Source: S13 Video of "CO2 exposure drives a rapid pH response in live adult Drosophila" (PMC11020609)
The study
The authors image a genetically encoded pH sensor in living, intact adult female Drosophila, through the ventral abdominal cuticle, to study intracellular pH in ovarian follicle cells when the fly is exposed to CO2. They compare control flies with flies lacking all six Imaginal disc growth factors (Idgf-null).

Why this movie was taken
It is one of the 11 Idgf-null recordings. The fly is glued to a glass-bottom dish and slightly flattened. 100% CO2 flows into the chamber from 1 to 2 min. The sensor, tpHusion, is expressed ubiquitously and tethered to the cell membrane. Green is superecliptic pHluorin (brighter at higher pH); magenta is FusionRed (relatively insensitive to pH). It is a single merged view. The yellow outline marks the main-body follicle cells of an egg chamber where both intensities were measured. Tissue can move with muscle contractions. One frame every 15 s, printed clock 00:00 to 10:00 min:sec. Scale bar 50 µm.

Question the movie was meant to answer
Does the green signal in the follicle cells change relative to magenta during the recording, and if so when and by how much?

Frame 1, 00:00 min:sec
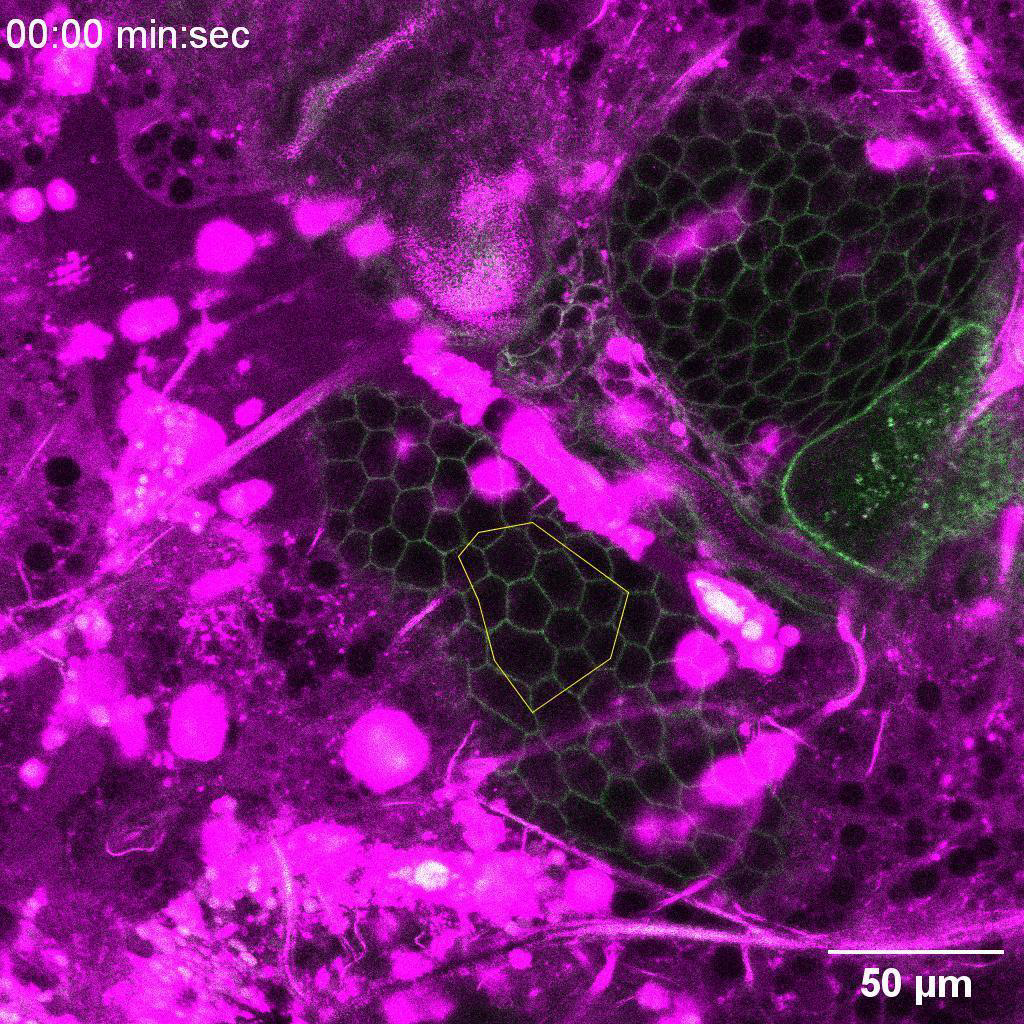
The ovary is seen here inside a living fly, through the abdominal cuticle. Each egg chamber is a germline cyst wrapped in a one-cell-thick follicular epithelium, which supports the growing oocyte and later secretes the eggshell. The polygonal mesh, with cells roughly 10-15 µm across, is this epithelium viewed face-on: membrane-tethered tpHusion traces the tightly packed cell borders and leaves the cell interiors dark.

Normally, acid-extruding transporters and buffers hold cytosolic pH near neutral. CO2 should arrive through the tracheae and haemolymph, cross membranes and hydrate to carbonic acid, a reaction sped by carbonic anhydrase. The released protons would dim pHluorin while leaving FusionRed nearly unchanged. The minute of CO2 therefore tests how far these cells acidify and how they recover without the six Idgfs, secreted chitinase-like proteins.

No CO2 has been given yet, so this is the baseline. PHluorin is visible along borders in the outlined cells and neighbouring egg chambers, so their cytosol is not strongly acidic, though one frame gives no absolute pH. A smooth, pHluorin-rich boundary enclosing puncta beside the larger epithelial sheet is probably germline. The FusionRed-rich surroundings probably include fat body, with dark lipid droplets, and muscle; some of the brightest bodies may be autofluorescent.

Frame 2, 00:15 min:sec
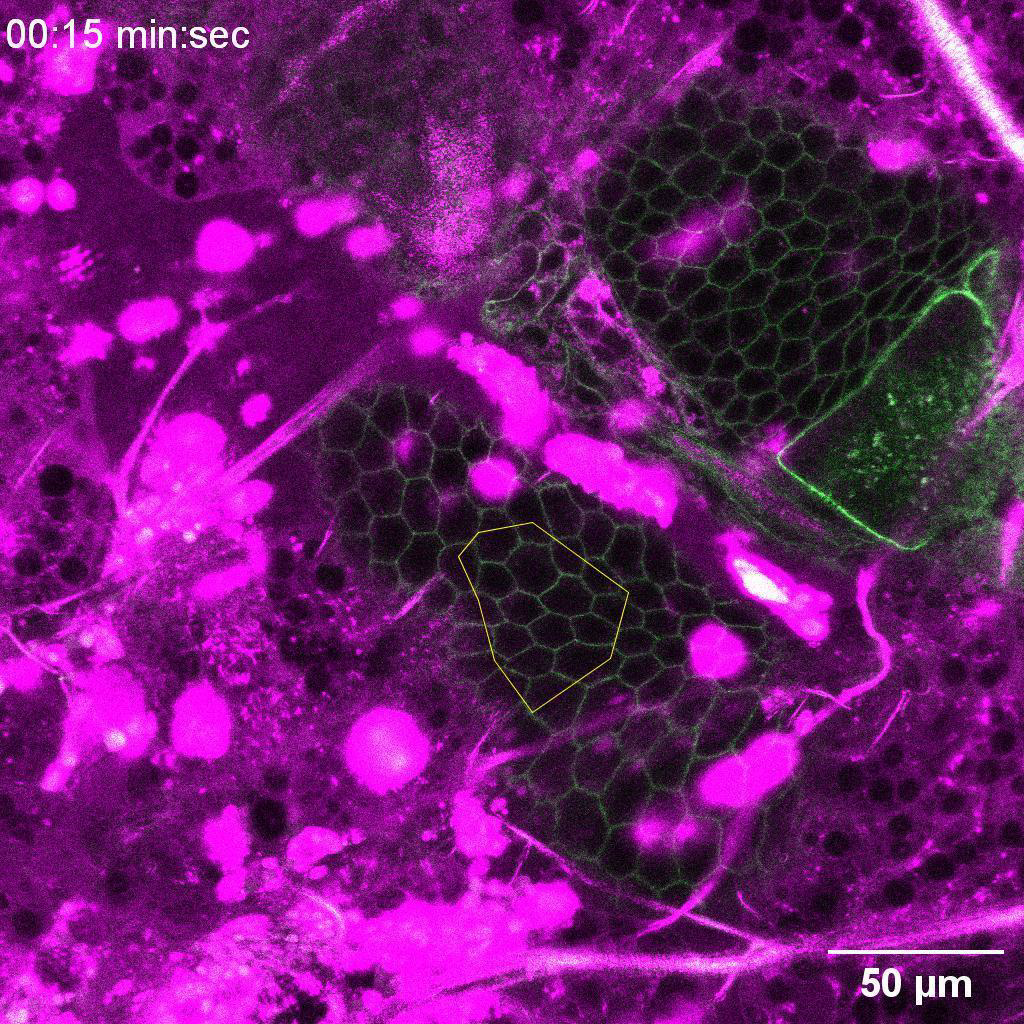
The ovary is moving before any CO2 arrives, while the follicle cells show no clear pH change. The FusionRed-rich bodies between the two egg chambers have shifted by about 10 µm relative to the epithelium in 15 s, and one long mass now appears as two pieces. That is far too fast for cell migration. Contraction of the muscle sheaths around the ovary and ovarioles is the likelier cause; in other preparations these contract spontaneously and help move egg chambers along.

The follicular sheets have shifted too. The outlined cells now look flatter and more numerous, probably because the epithelium slid and tilted under the fixed outline rather than because cells rearranged or divided. The smooth, probable germline boundary has gone from rounded to sharp-cornered, consistent with deformation or a new optical plane.

PHluorin still marks the outlined borders at similar strength relative to FusionRed, suggesting steady cytosolic pH. Small brightness differences elsewhere could simply reflect depth.

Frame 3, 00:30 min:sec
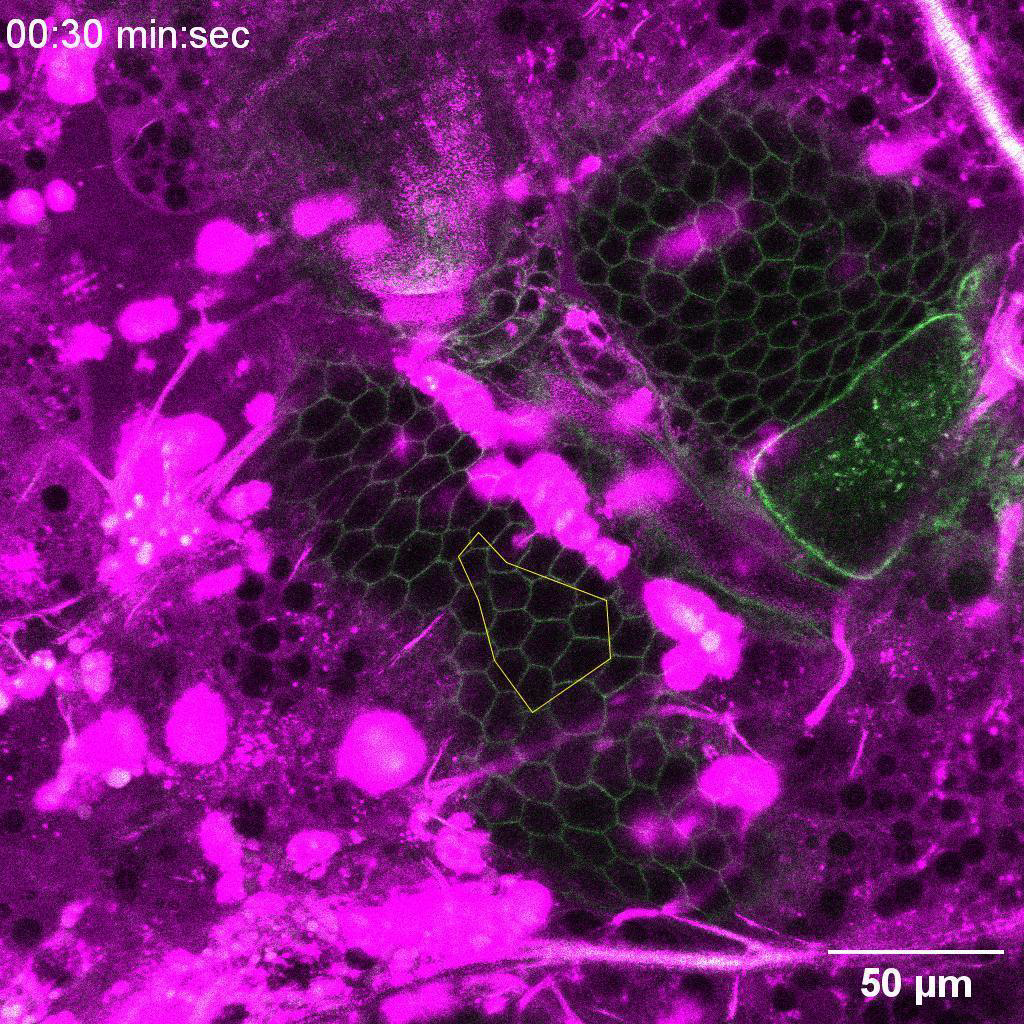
The ovary keeps moving before CO2 arrives, and the follicle cells still show no convincing pH change. The FusionRed-rich bodies between the egg chambers travelled roughly 15-25 µm in 15 s, and the nearby probable germline compartment shifted and regained rounder corners. Large bodies elsewhere and the thick fibre near the edge of the view barely moved. This uneven displacement argues against the whole fly shifting and favours local contraction of ovarian muscle, though gut or body-wall muscle could also push the ovary.

The follicular sheet holding the outlined cells slid the same way, and the band of FusionRed-rich tissue that crosses its face-on mesh, already present at the start, now interrupts it more widely. The epithelium probably bent out of the optical plane or slipped beneath that tissue; its cells remain tightly joined on either side, with no sign of tearing.

PHluorin still marks the borders at similar strength relative to FusionRed, consistent with a steady baseline. The outline was redrawn between these frames, so the sampled cells can differ.

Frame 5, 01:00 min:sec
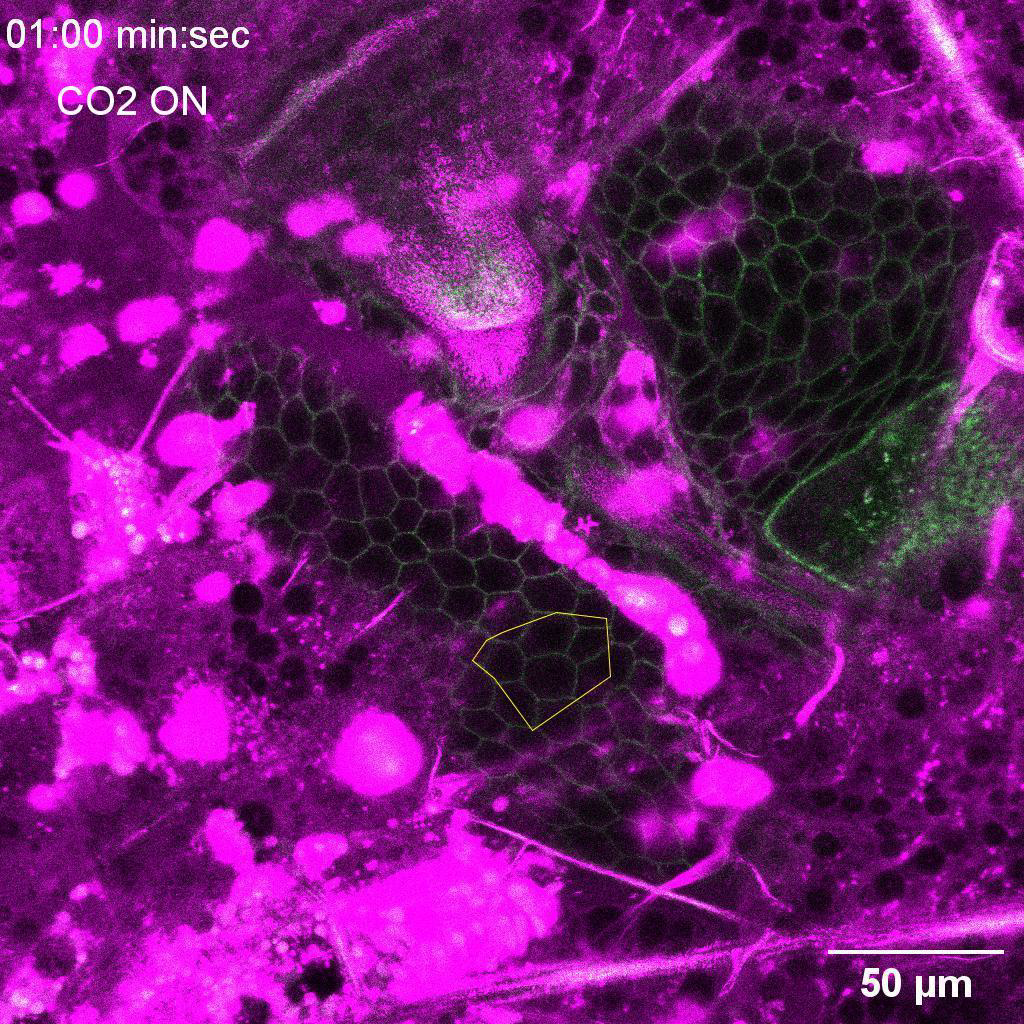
CO2 has just been switched on, and the follicle cells show no convincing acidification yet. The borders of the outlined cells are about a third weaker in pHluorin than 15 s earlier, but their FusionRed fell by about a quarter in the same step, and the second egg chamber's mesh kept its baseline ratio. A sheet that tilted or sank out of the optical plane explains this better than a pH drop, and the outline also covers a smaller, repositioned patch of cells. CO2 crosses membranes quickly and could release protons within seconds, but gas must first fill the chamber and tracheae, so a delay is expected.

Contraction is now pulling on more than the ovary. The thick fibre beneath the egg chambers, bowed at 00:45, has straightened, and a taut thin strand, perhaps trachea or muscle, crosses the lower follicular sheet. Because movement preceded the gas, it needn't be a CO2 response. PHluorin loss relative to FusionRed across several egg chambers would be needed to show acidification.

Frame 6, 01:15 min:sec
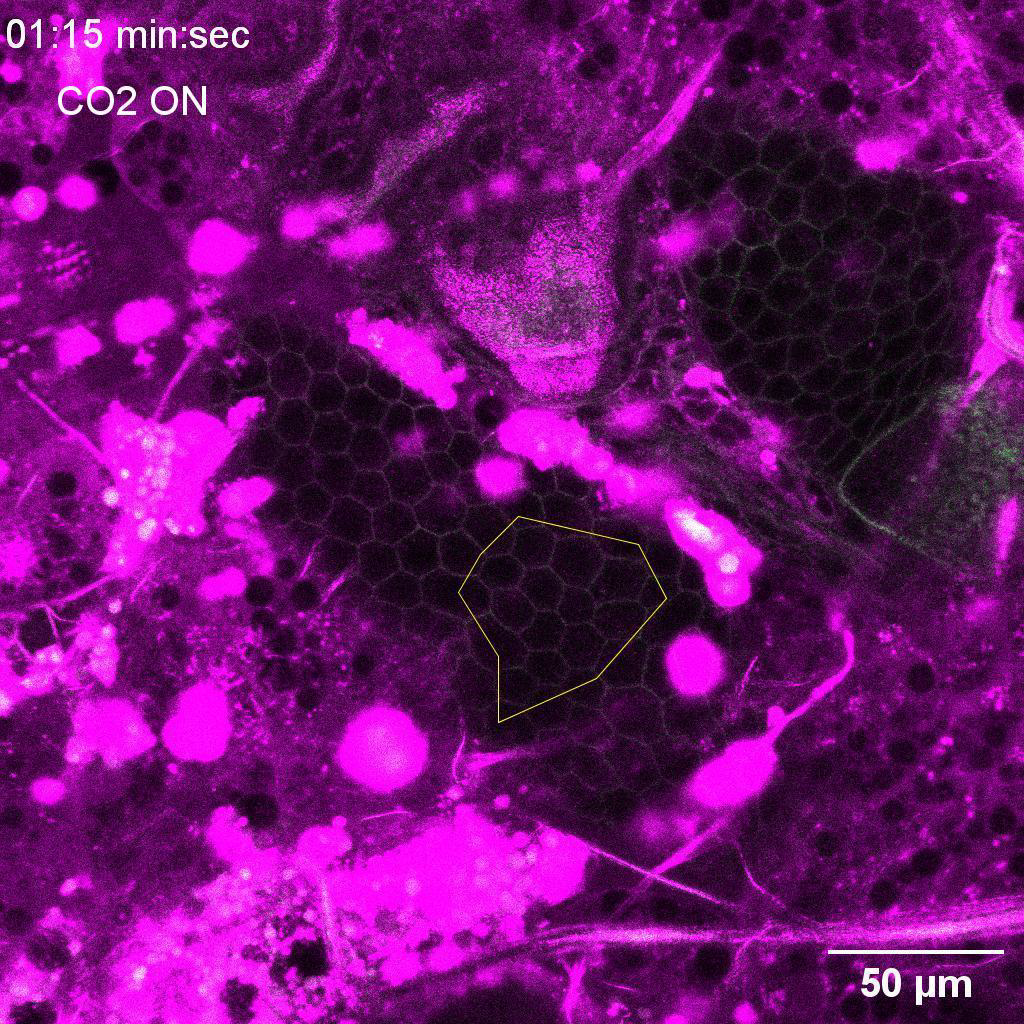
The follicle cells are now acidifying, within about 15 s of CO2 being switched on. PHluorin relative to FusionRed along cell borders has fallen to roughly half of baseline in the outlined chamber and about 60% in the second, leaving a thin grey mesh where FusionRed persists. The outlined sheet lies more face-on than before, with crisp, regular polygons, so tilt or defocus cannot explain the loss. CO2 has probably entered the cells and hydrated to carbonic acid, releasing protons faster than buffers and acid extruders can remove them.

The drop isn't confined to follicle cells: the probable germline and the rounded tissue between the chambers have lost pHluorin too, as expected for a gas spreading through the body. The germline still looks greener, but its ratio has fallen by about the same fraction as the follicle cells', so it probably just started brighter.

The FusionRed-rich bodies between the chambers moved by roughly 25 µm in this step, so CO2 has not yet stilled the muscle.

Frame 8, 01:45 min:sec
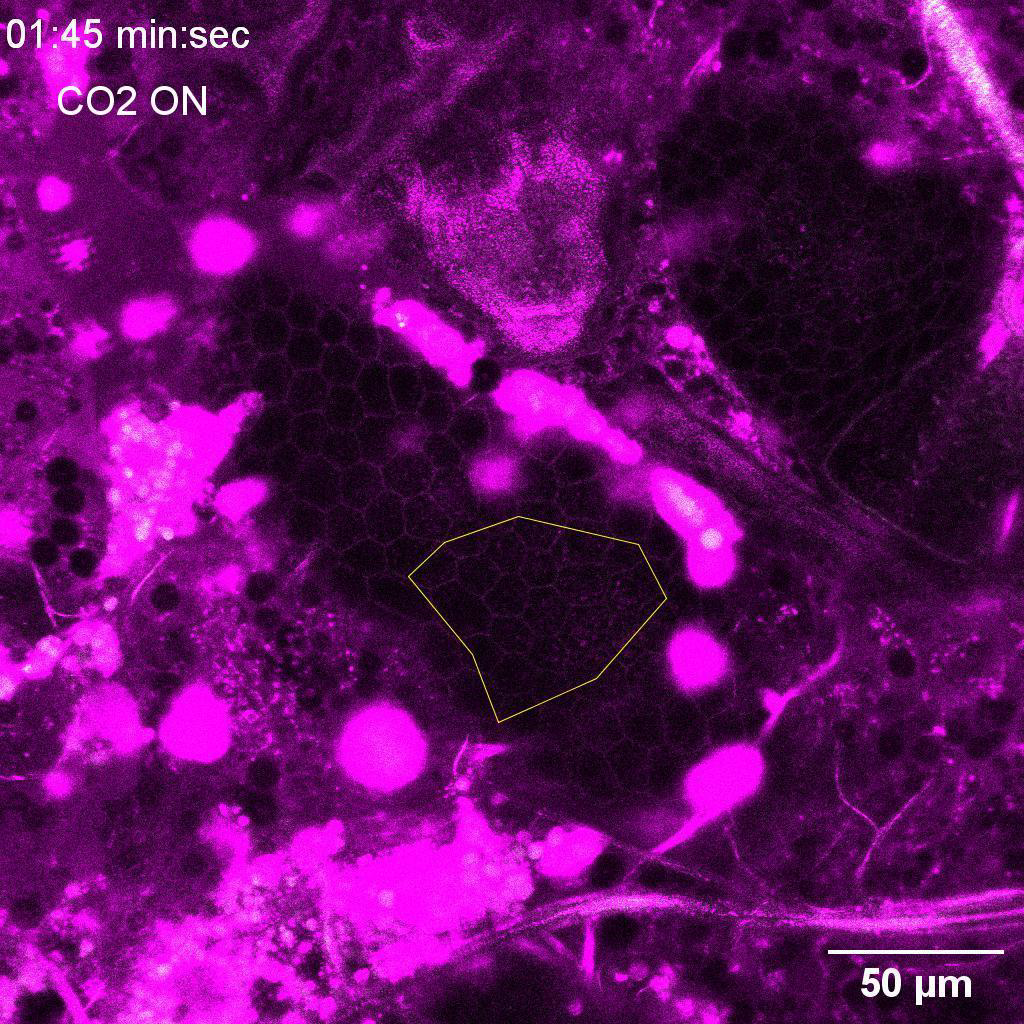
The follicle cells have become still more acidic, and acid loading now clearly outruns their buffering and proton extrusion. PHluorin along their borders, weak at 01:15, faded further by 01:30 and is barely detectable at 01:45 in both egg chambers, where its ratio to FusionRed is about a quarter of baseline. A faint FusionRed mesh remains, so the membranes and sensor are still present, though FusionRed is dimmer in places and fine puncta in the outlined sheet suggest a slightly different optical plane. With pHluorin near its floor, any further acidification would be hard to read.

The probable germline loses its pHluorin in step with the follicle cells, so its earlier excess reflected a higher starting signal, not protection. Pale spots in some FusionRed-rich bodies persist throughout, favouring autofluorescence there and arguing against a general loss of green detection.

Muscle activity falls away: the bodies between the egg chambers moved about 6 µm by 01:30 and about 3 µm by 01:45, after roughly 25 µm in the 15 s before. This fits the onset of CO2 anaesthesia.

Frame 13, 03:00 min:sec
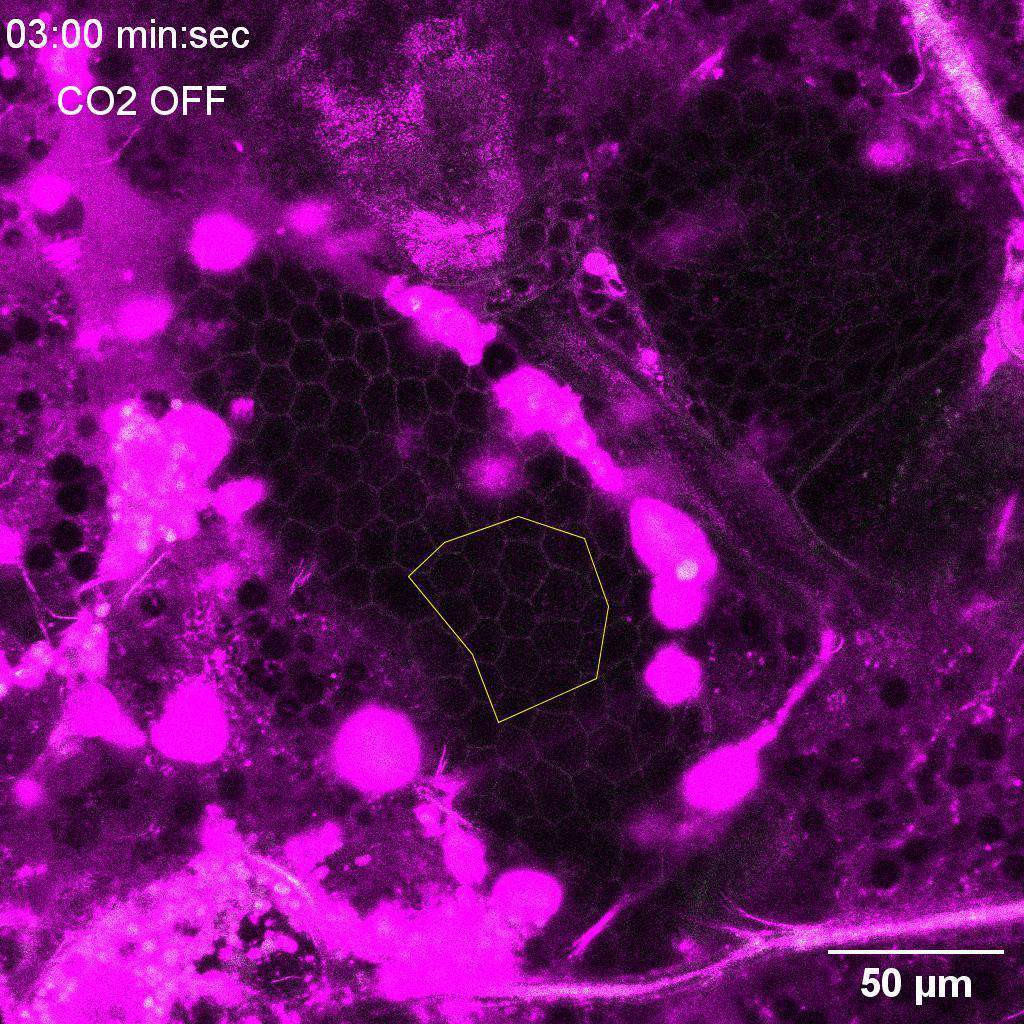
The follicle cells begin to recover soon after CO2 is switched off, although they remain strongly acidic. PHluorin stays at its floor at 02:00, creeps up in the outlined cells at 02:15, and rises in both egg chambers from 02:30, step by step, to a thin grey mesh at 03:00. By then its border ratio to FusionRed is still less than half of baseline. The rise starts while the tissue is almost still and FusionRed borders do not brighten, so refocusing is not the cause. The probable germline regains faint pHluorin puncta over the same period.

The lag of only about 15-30 s probably reflects the time needed to flush CO2 from the chamber, tracheae and haemolymph. As CO2 leaves the cells, bicarbonate and protons recombine and pH rises; acid extruders may help, but this movie cannot separate the two.

Muscle activity was also suppressed: tissues stayed almost still until 02:45. Then, by 03:00, the lower fibre was reshaped, the lower follicular sheet slid by about 25 µm and the bodies between the chambers by up to about 10 µm. This strengthens the case for transient CO2 anaesthesia.

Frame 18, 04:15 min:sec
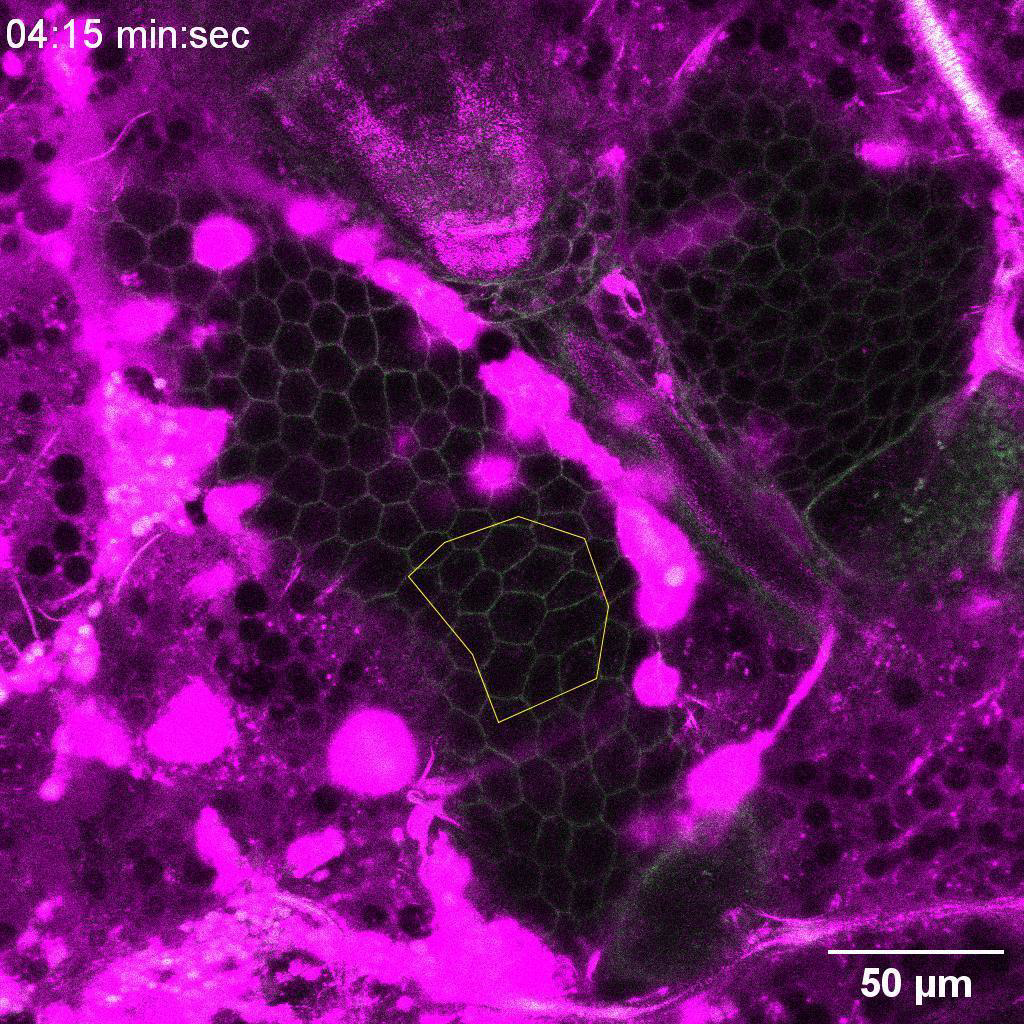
The follicle cells are steadily shedding their acid load. PHluorin along their borders climbs in even steps relative to FusionRed, still mostly grey at 03:30 and distinctly green by 04:00 to 04:15, when the ratio has reached about 85% of baseline in the outlined cells and about 70% in the second chamber. Both egg chambers brighten together while their FusionRed changes much less, and the outline is unchanged, so refocusing alone is an unlikely cause. Recovery takes minutes where the fall took well under one. CO2 washout probably drives it, perhaps limited by clearance from haemolymph and tissue, with some help from acid extruders.

The probable germline regains its pHluorin haze and puncta in step with the follicle cells; it looks greener sooner because its baseline signal was stronger. Beyond the far end of the outlined chamber's mesh, a second pHluorin-rich compartment emerges faintly from 03:15 and is a smooth-edged oval by 04:15, probably germline rolling into the optical plane while regaining its signal.

Without Idgfs, these cells can still begin restoring their pH; whether they do so at the normal rate requires controls. Small, uneven tissue shifts suggest muscle activity is returning.

